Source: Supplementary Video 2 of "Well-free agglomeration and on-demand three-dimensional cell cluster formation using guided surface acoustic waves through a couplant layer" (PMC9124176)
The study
The authors use a 100-MHz surface acoustic wave device beneath an ultra-low attachment petri dish, joined to it by a tiny droplet of Tween 20, to drive flow in the culture medium without touching it. They test what this flow does to suspended human embryonic kidney (HEK293) cells and to groups of them.

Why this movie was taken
A flat, monolayer to few-layer group of HEK293 cells had already been gathered with the device and left about 5 min so that cells could bind weakly. The input power was then raised to about 350 mW, with the vortex flow directed at the left edge of the group. Single panel, camera on a long-working-distance microscope with a 5X objective; no fluorescent marker is described. The paper says dark chevron-shaped spots in a related figure mark where the couplant touches the dish; the dark angular shape here is probably such a mark. The movie is described as real time; no clock or scale bar is visible in the frames supplied.

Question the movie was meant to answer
How do the shape, position and cohesion of the cell group respond, if at all, to the stronger acoustic drive?

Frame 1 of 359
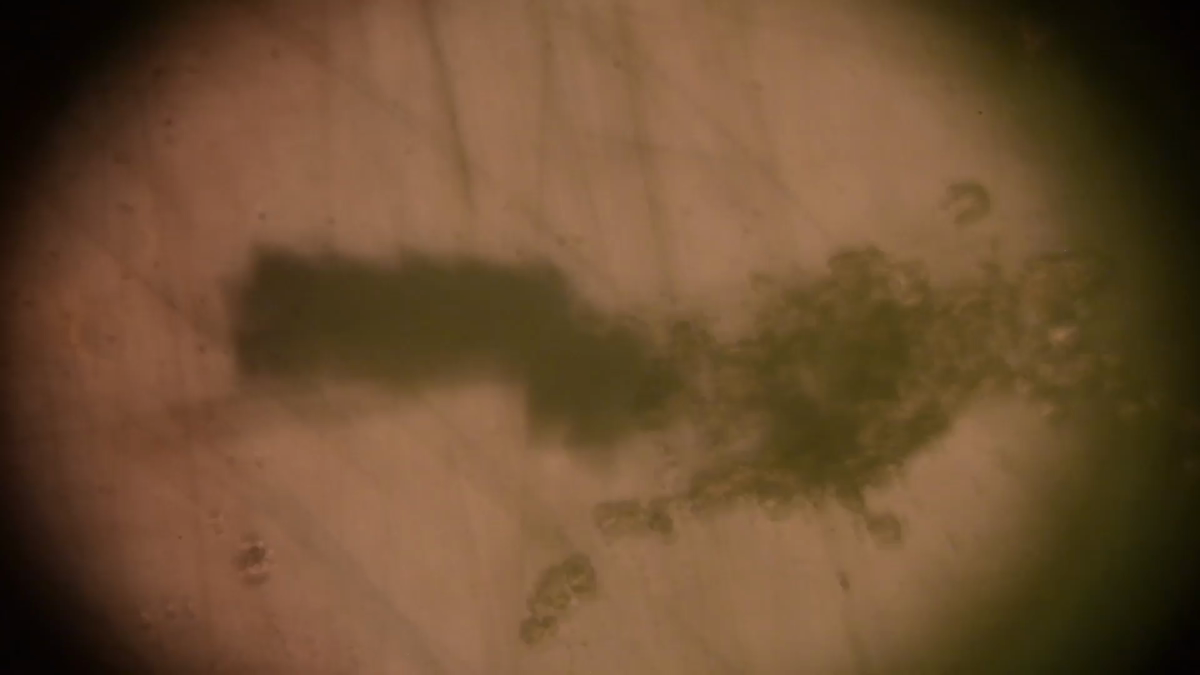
HEK293 cells here have been swept together into a flat, loose raft on an ultra-low attachment dish, where they have little to grip except each other. In other work, HEK293-derived cells adhere to one another largely through N-cadherin: they form calcium-dependent aggregates within 30 minutes and fail to do so when its gene is knocked out [PMC5936767]. Compacting a group into a smooth spheroid normally takes far longer, so after about five minutes these contacts are probably few and weak.

The raft's appearance fits that early state: its outline is ragged, light passes through gaps between rounded cells, a sparse sheet trails away on the side far from the dark angular mark, and small clumps and a curved cluster lie separate from the main body. The darker centre may be where cells overlap in layers.

The blurred mark is not cells. The authors' companion movie labels it as an indicator of the dish's position and places the couplant centre elsewhere, just inside the raft flank that bears a knobbed stalk. Sound therefore probably enters beneath the raft itself, driving a vortex whose flow meets the edge facing the mark. Shear and drag will then compete with cell–cell adhesion: the raft could shift whole, rotate, fold and compact, or shed cells. One still frame cannot show whether flow has begun.

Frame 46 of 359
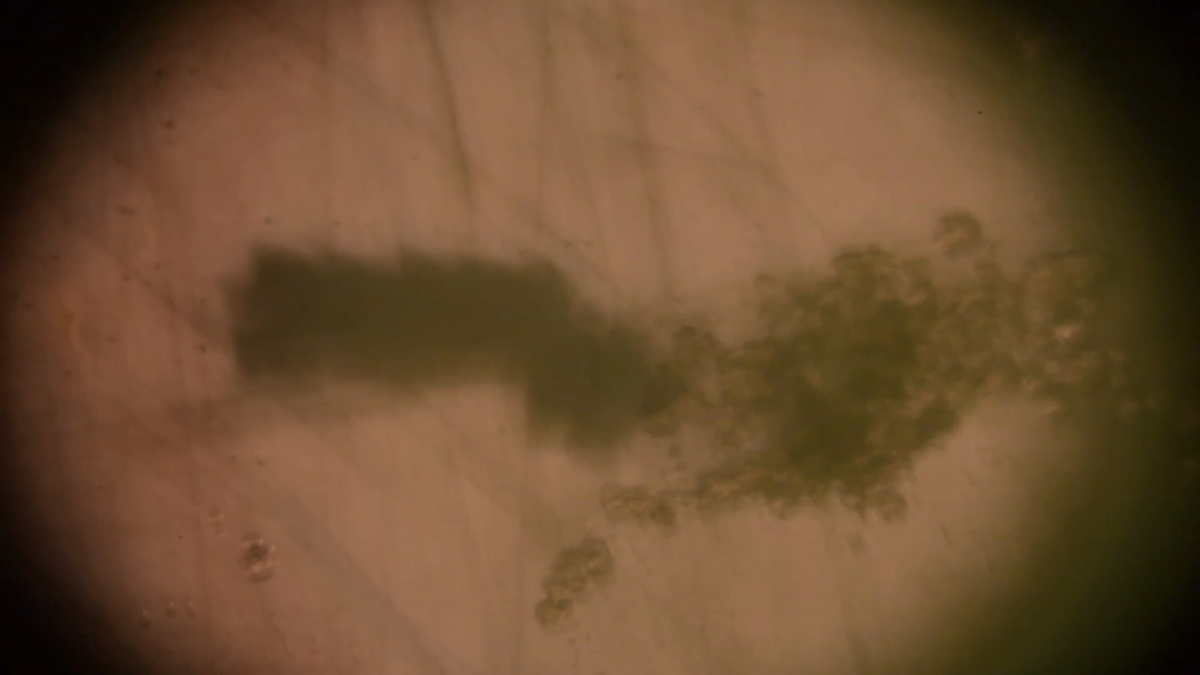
Flow in the medium is now drawing loose HEK293 cells in toward the raft, while the raft holds together. The curved cluster and the small stray particle on the opposite side of the raft drift toward it from opposite directions, and the elongated clump nearer the mark moves obliquely the same way. The angular mark and the scratches stay fixed, so this steady convergence is not stage drift. It fits fluid recirculating along the dish floor toward the raft. In real-time footage, it is probably too fast for cells crawling or contracting.

The raft itself barely shifts, its dense middle edging away from the mark together with the sparse cells on the far side. Its clearest shape change is a short stalk of cells with a knob at the tip, which tucks back against the margin without breaking off. The few contacts there therefore bend like a hinge but hold, probably through young cadherin bonds. No cells visibly shed, so drag appears to be gathering and folding loose edges rather than overcoming adhesion.

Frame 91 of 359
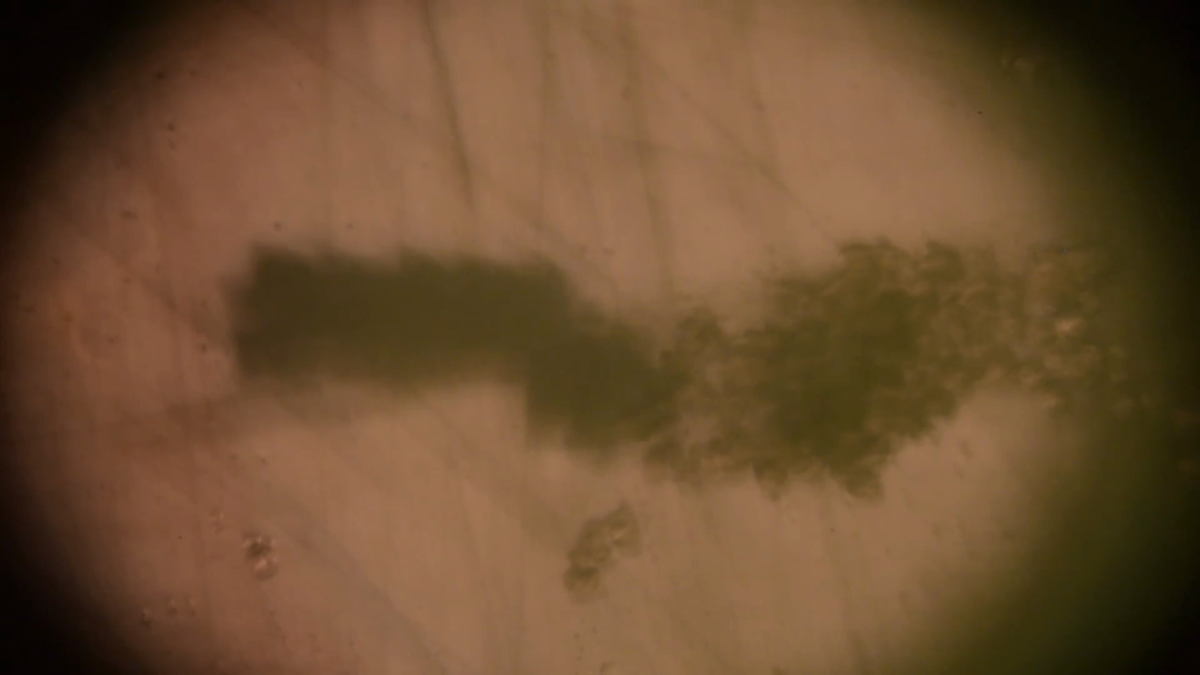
The flow is now packing the HEK293 raft from its flanks, pushing loosely hinged cells inward faster than they could pull themselves together. The thin arm of cells trailing along the raft's edge nearest the elongated clump swings up against the main body, largely closing the pale gap behind it. On the opposite flank, the curved cluster reaches the margin and becomes hard to tell apart from it. The raft therefore narrows between these flanks while its dense middle stays nearly in place.

Both moves are gradual, and the arm bends without visibly breaking, so its few contacts still carry the drag. The elongated clump keeps advancing as one piece but has not docked. A small pair of cells far from the raft hardly moves, so inflow is probably weak there, or the pair is held to the dish.

Touching is not yet bonding: the curved cluster may only be pressed against the raft or overlapping it. Each new contact could still let cadherins engage.

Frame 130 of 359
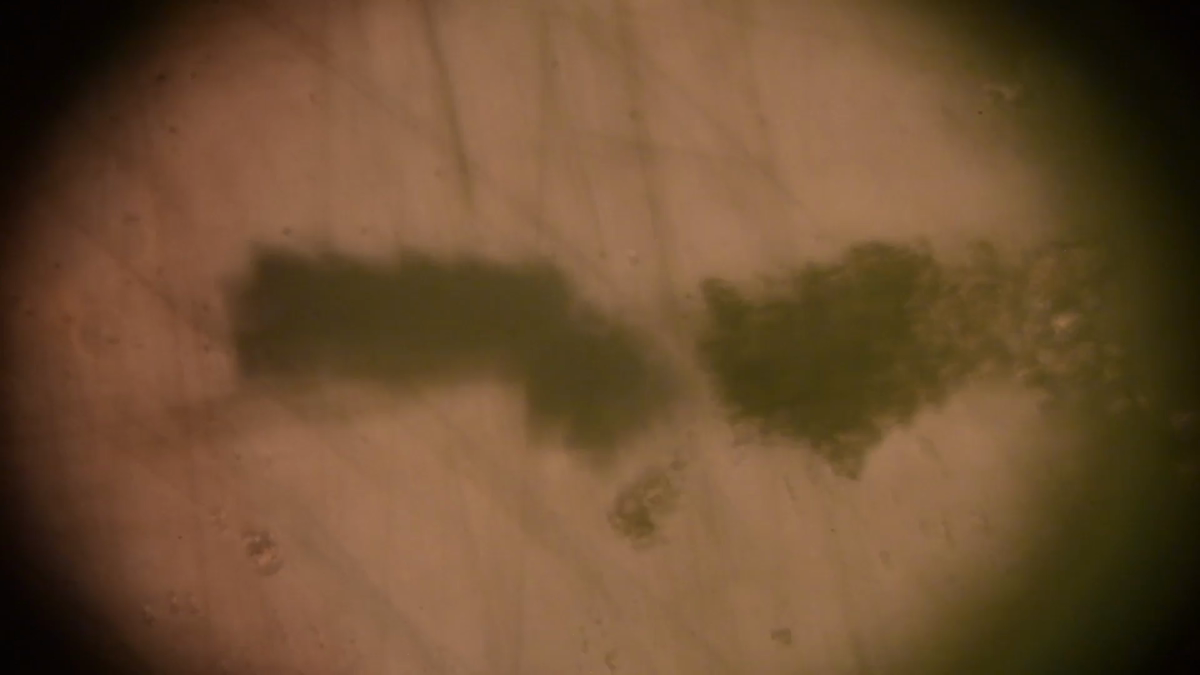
The flow now folds or heaps the raft's thin near edge onto its dense middle, turning a sparse part of the sheet into thicker, stacked cells. The authors' companion movie labels this step folding. The pale gaps between these cells fill in gradually, then the margin pulls clear of the dark mark late in the interval, uncovering a clear strip of dish beside it.

The raft shrinks as this region darkens, and no large fragment is left behind, so the cells are probably overlapping rather than being lost. The darkening follows the cells, which favours layering. Contacts along the edge evidently carry enough tension to bring neighbours with them, whereas actomyosin-driven compaction normally takes far longer.

The sparse cells on the far side stay loose. They have stopped edging away from the mark and now creep very slightly back toward it, so the force has not carried the raft away whole; flow may be converging on it from both sides. The elongated clump keeps approaching, turning and shortening, while a few small bits at its tip may be loosely held or shed cells.

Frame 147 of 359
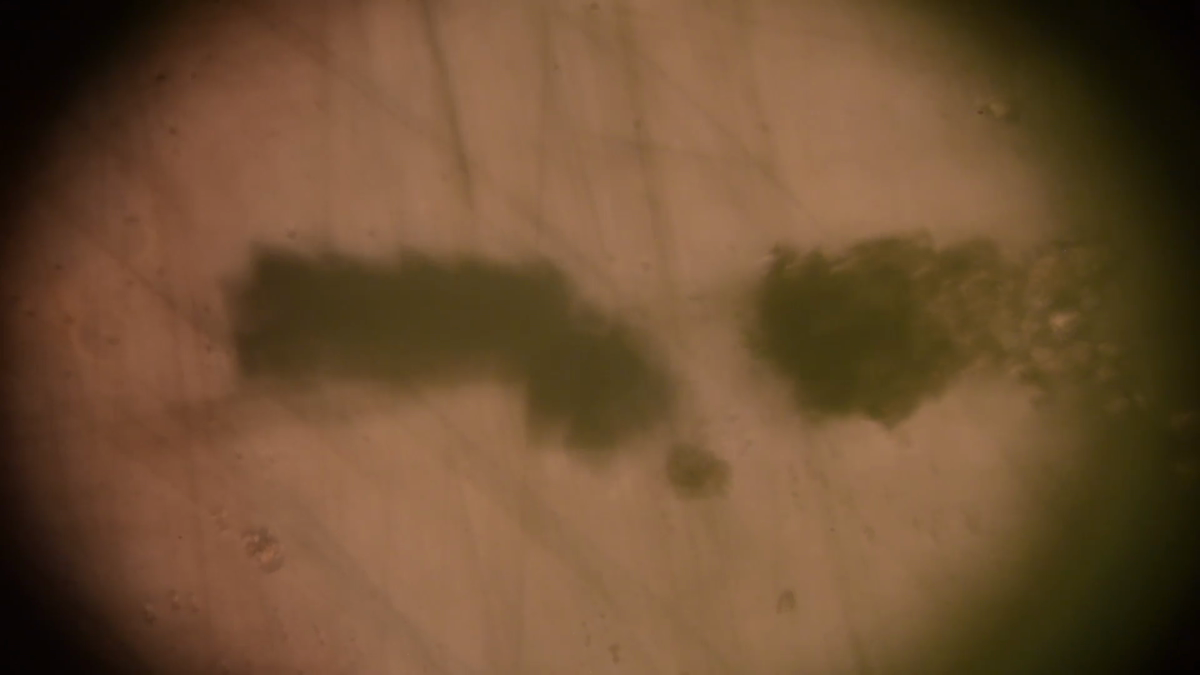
The flow is now rolling the HEK293 sheet into a thicker, rounder mass. The near margin retreats steadily from the dark mark, turning from ragged and angular to smoothly curved, and the pointed group of cells on the flank facing the clump is drawn in until only a small nub remains. The raft's centre darkens as its outline shrinks, consistent with cells stacking. The near edge also blurs while the scratches on the dish stay unchanged, so that edge is probably lifting out of focus and curling over.

Movement falls off steadily across the raft, from fastest at the near edge to almost nothing at the far side, so the sheet is being shortened rather than carried as a block. The sparse cells beyond creep a little the opposite way, toward the advancing mass. They are therefore not simply fixed to the dish; a weak return flow may be drawing them in. At the upper far shoulder, where the curved cluster had docked, a dark blurred group begins to slide out over them.

The elongated clump turns, loses its pale gaps and becomes a small dark ball as it nears the raft. Folding or tipping on edge could both explain this. Its cells stay together, so young contacts appear able to transmit the load without failing.

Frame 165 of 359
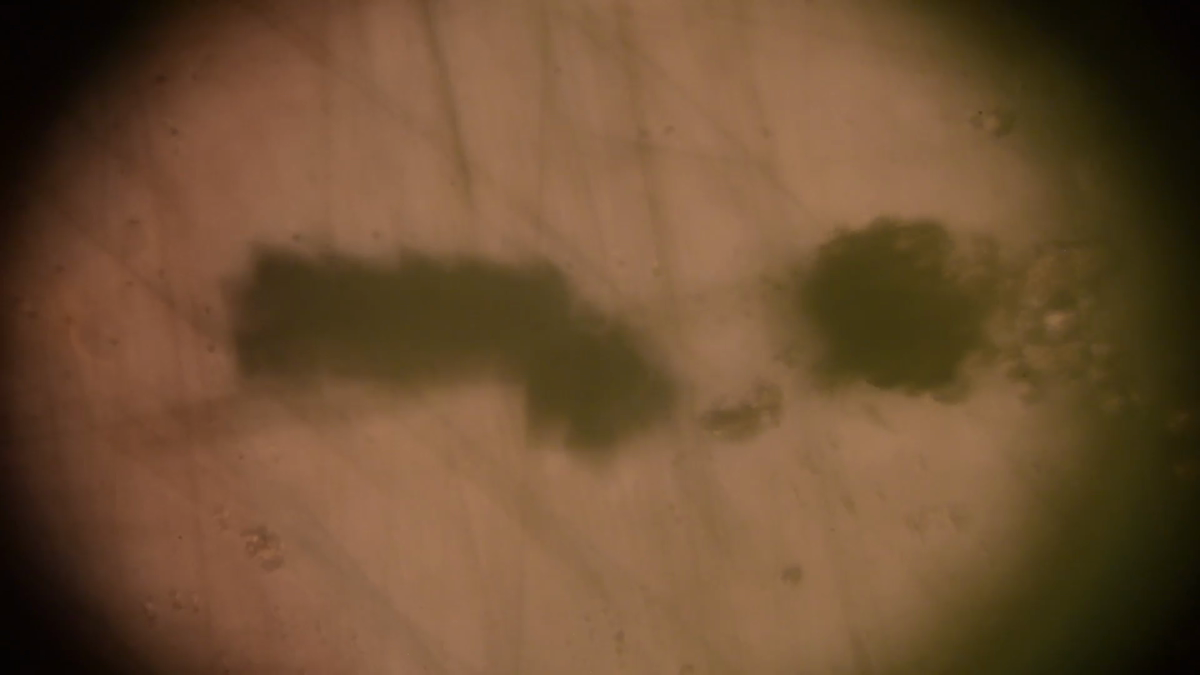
The flow now shifts the compacted HEK293 mass away from the dark mark as a nearly single body, so its contacts spread the drag across many cells. Its upper part travels farther than its lower part, which suggests it is turning or still folding as it rounds up. The sparse cells beyond drift slowly the other way, toward the mass, so the two sides close on each other. This is what opposed inflows would produce, and it argues against these cells being firmly stuck to the dish.

Cohesion is not complete: early in the interval, a small group at the far upper shoulder separates and is swept outward to the edge of view. It passes, blurred, over sparse cells that hardly react, so it has probably lifted above the dish floor. This is the first clear loss of a group from the raft. It leaves from where the curved cluster had docked, so recently made contacts may have failed first.

The clump near the mark opens back into an elongated, gapped shape as it approaches. Its brief ball shape was therefore probably a thin flake tumbling or temporarily folding, rather than lasting compaction.

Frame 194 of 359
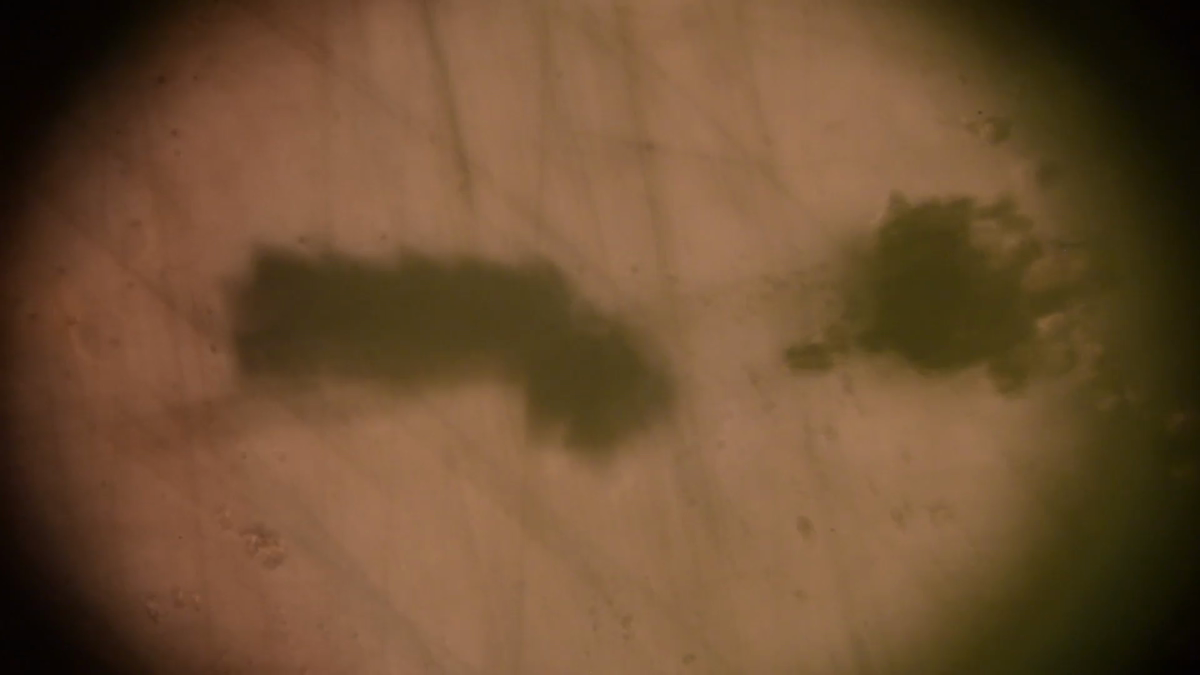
The flow now tests the raft's weakest contacts while its thick core travels on together. As the HEK293 mass moves farther from the dark mark, a spur of cells rises from its upper far shoulder, lengthens and thins to a knobbed tip. The tip then detaches and is swept outward, following the earlier fragment's path. Drag pulling on a few young contacts in series would explain this: the narrow neck fails where the core, with many neighbours sharing load, does not.

A second, lower arm of cells reaches out from the core across the sparse far-side cells and stays attached. Pale gaps open beside the spur's base and the outline becomes ragged again. The mass is therefore not a consolidated spheroid; as its upper part continues to outrun its lower part, rolling may be exposing loose cells, or flow may be peeling them up. The bright cells beyond keep drifting slowly toward the mass as it closes on them.

Meanwhile the elongated clump catches up and draws in, reaching the trailing margin with small bits between them. Whether it has bonded is unclear, so gathering and shedding now proceed together.

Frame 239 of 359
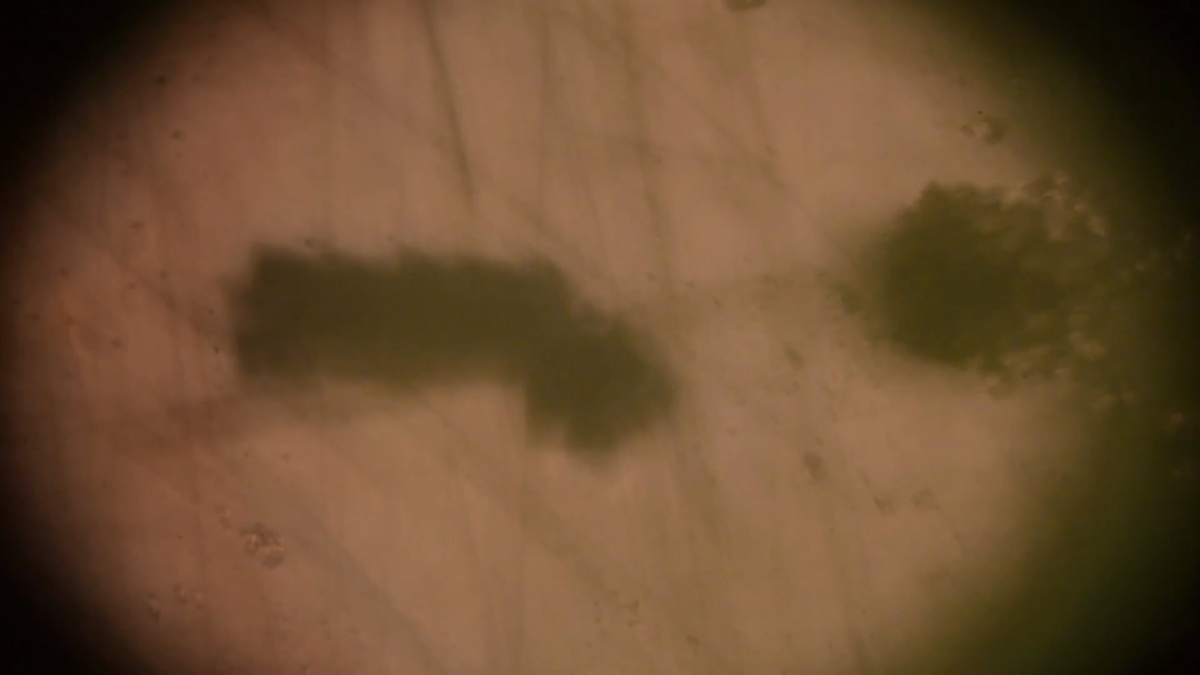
The flow now docks the elongated clump onto the HEK293 mass. The clump slides along the trailing margin, shortens to a blunt spur, then disappears into the dark body around mid-interval, leaving only a small blurred nub beside it. This fits capture, but being pressed against, or tucked under, the mass would look the same. Seconds of contact allow at most the first cadherin bonds.

On the far side the mass meets the sparse cells that had been drifting toward it. The brightest of them vanishes beneath or behind its dark front soon after frame 200, and others lower down stop approaching and are nudged back outward. The mass therefore rolls over or shoves these cells rather than being halted by a fixed barrier. New bright clusters then appear along a ragged fringe, probably cells turned over or exposed by this rolling.

The near edge still moves away from the dark mark, but more slowly than before; drag may weaken with distance from the jet, and the cells ahead may also resist. No large detachment is obvious, though the dim edge could hide small losses. Small cells nearby drift toward the mass, so inflow along the dish floor continues.

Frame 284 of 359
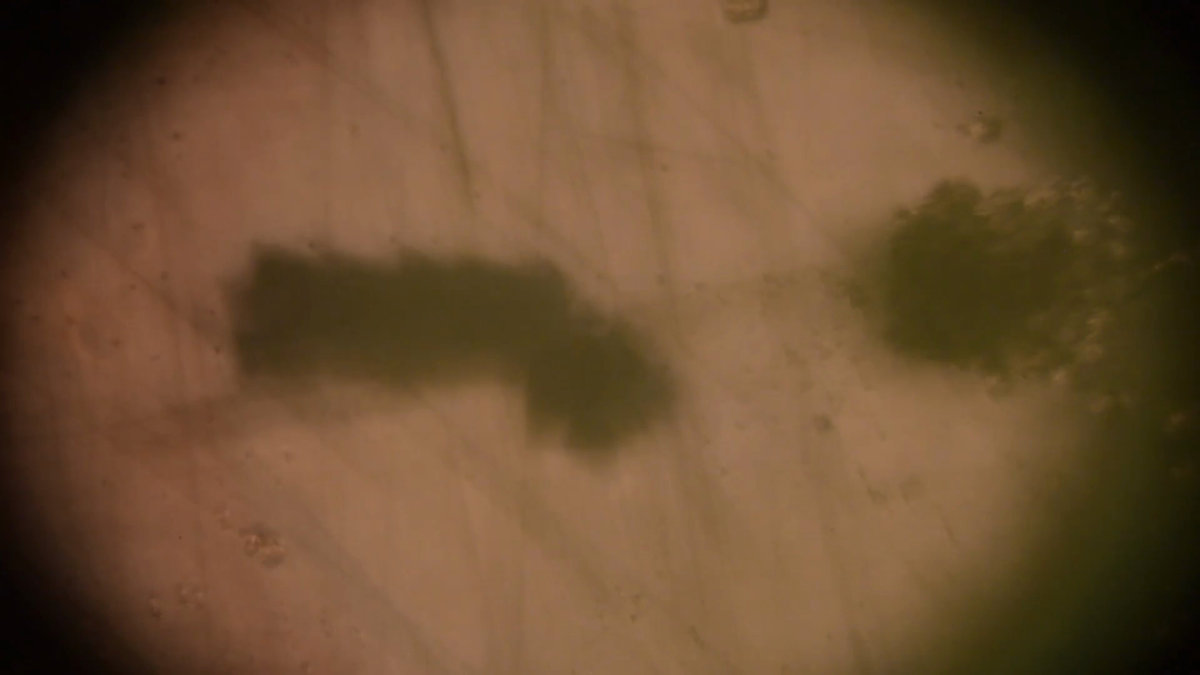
The HEK293 mass is no longer moving as a block: its near edge has almost stopped, while its upper part still creeps away from the dark mark. The upper fringe and the bumpy upper margin travel outward together, whereas the lower fringe holds its place. The mass is therefore widening and slowly shearing or turning, not simply pressed to rest against fixed cells.

This would follow if flow still drags the upper part while the lower part is balanced or held. The broad upper shoulder becomes a rounded lobe as it moves, and the dark core reaches farther toward the loose, bright fringe. Slow rolling or spreading of cells would explain both, though a tilt or focus change could contribute. A small cell group below keeps drifting toward the mass and another at the opposite edge of view edges inward, so the flow has not stopped.

No clear group detaches, and the captured clump does not reappear. Cohesion is holding under sustained drag, but the ragged fringe argues against a mature spheroid; this remains mechanical packing, with perhaps only early cadherin bonding.

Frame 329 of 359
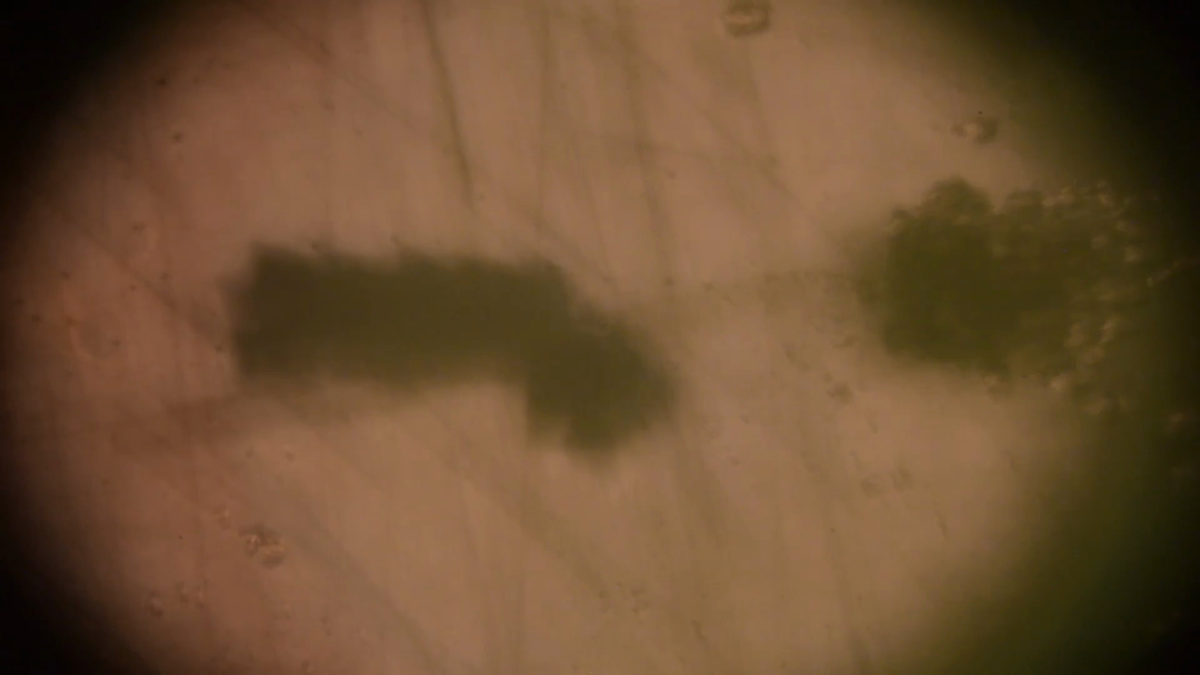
The HEK293 mass is settling, but its upper part has not yet stopped. The near edge and lower fringe hold still, while the upper lobe and, more clearly, the upper far fringe keep creeping away from the dark mark, more slowly as the interval goes on. The mass therefore widens a little further. Drag still seems to act on the upper cells while the lower ones are balanced or held.

The part between the upper lobe and the loose fringe becomes paler and more textured, so the stacked core looks less uniform there. Its outer cells are moving away from a stationary near edge, so cells are probably spreading into a thinner layer or rolling, although a small tilt or focus change could look similar.

The small cell group below still moves toward the mass and the one at the upper edge of view still edges inward, so inflow along the dish floor persists. No group visibly detaches, so the contacts withstand this sustained load. The bumpy outline still shows separate rounded cells, consistent with a held-together pile that has not matured into a smooth spheroid.

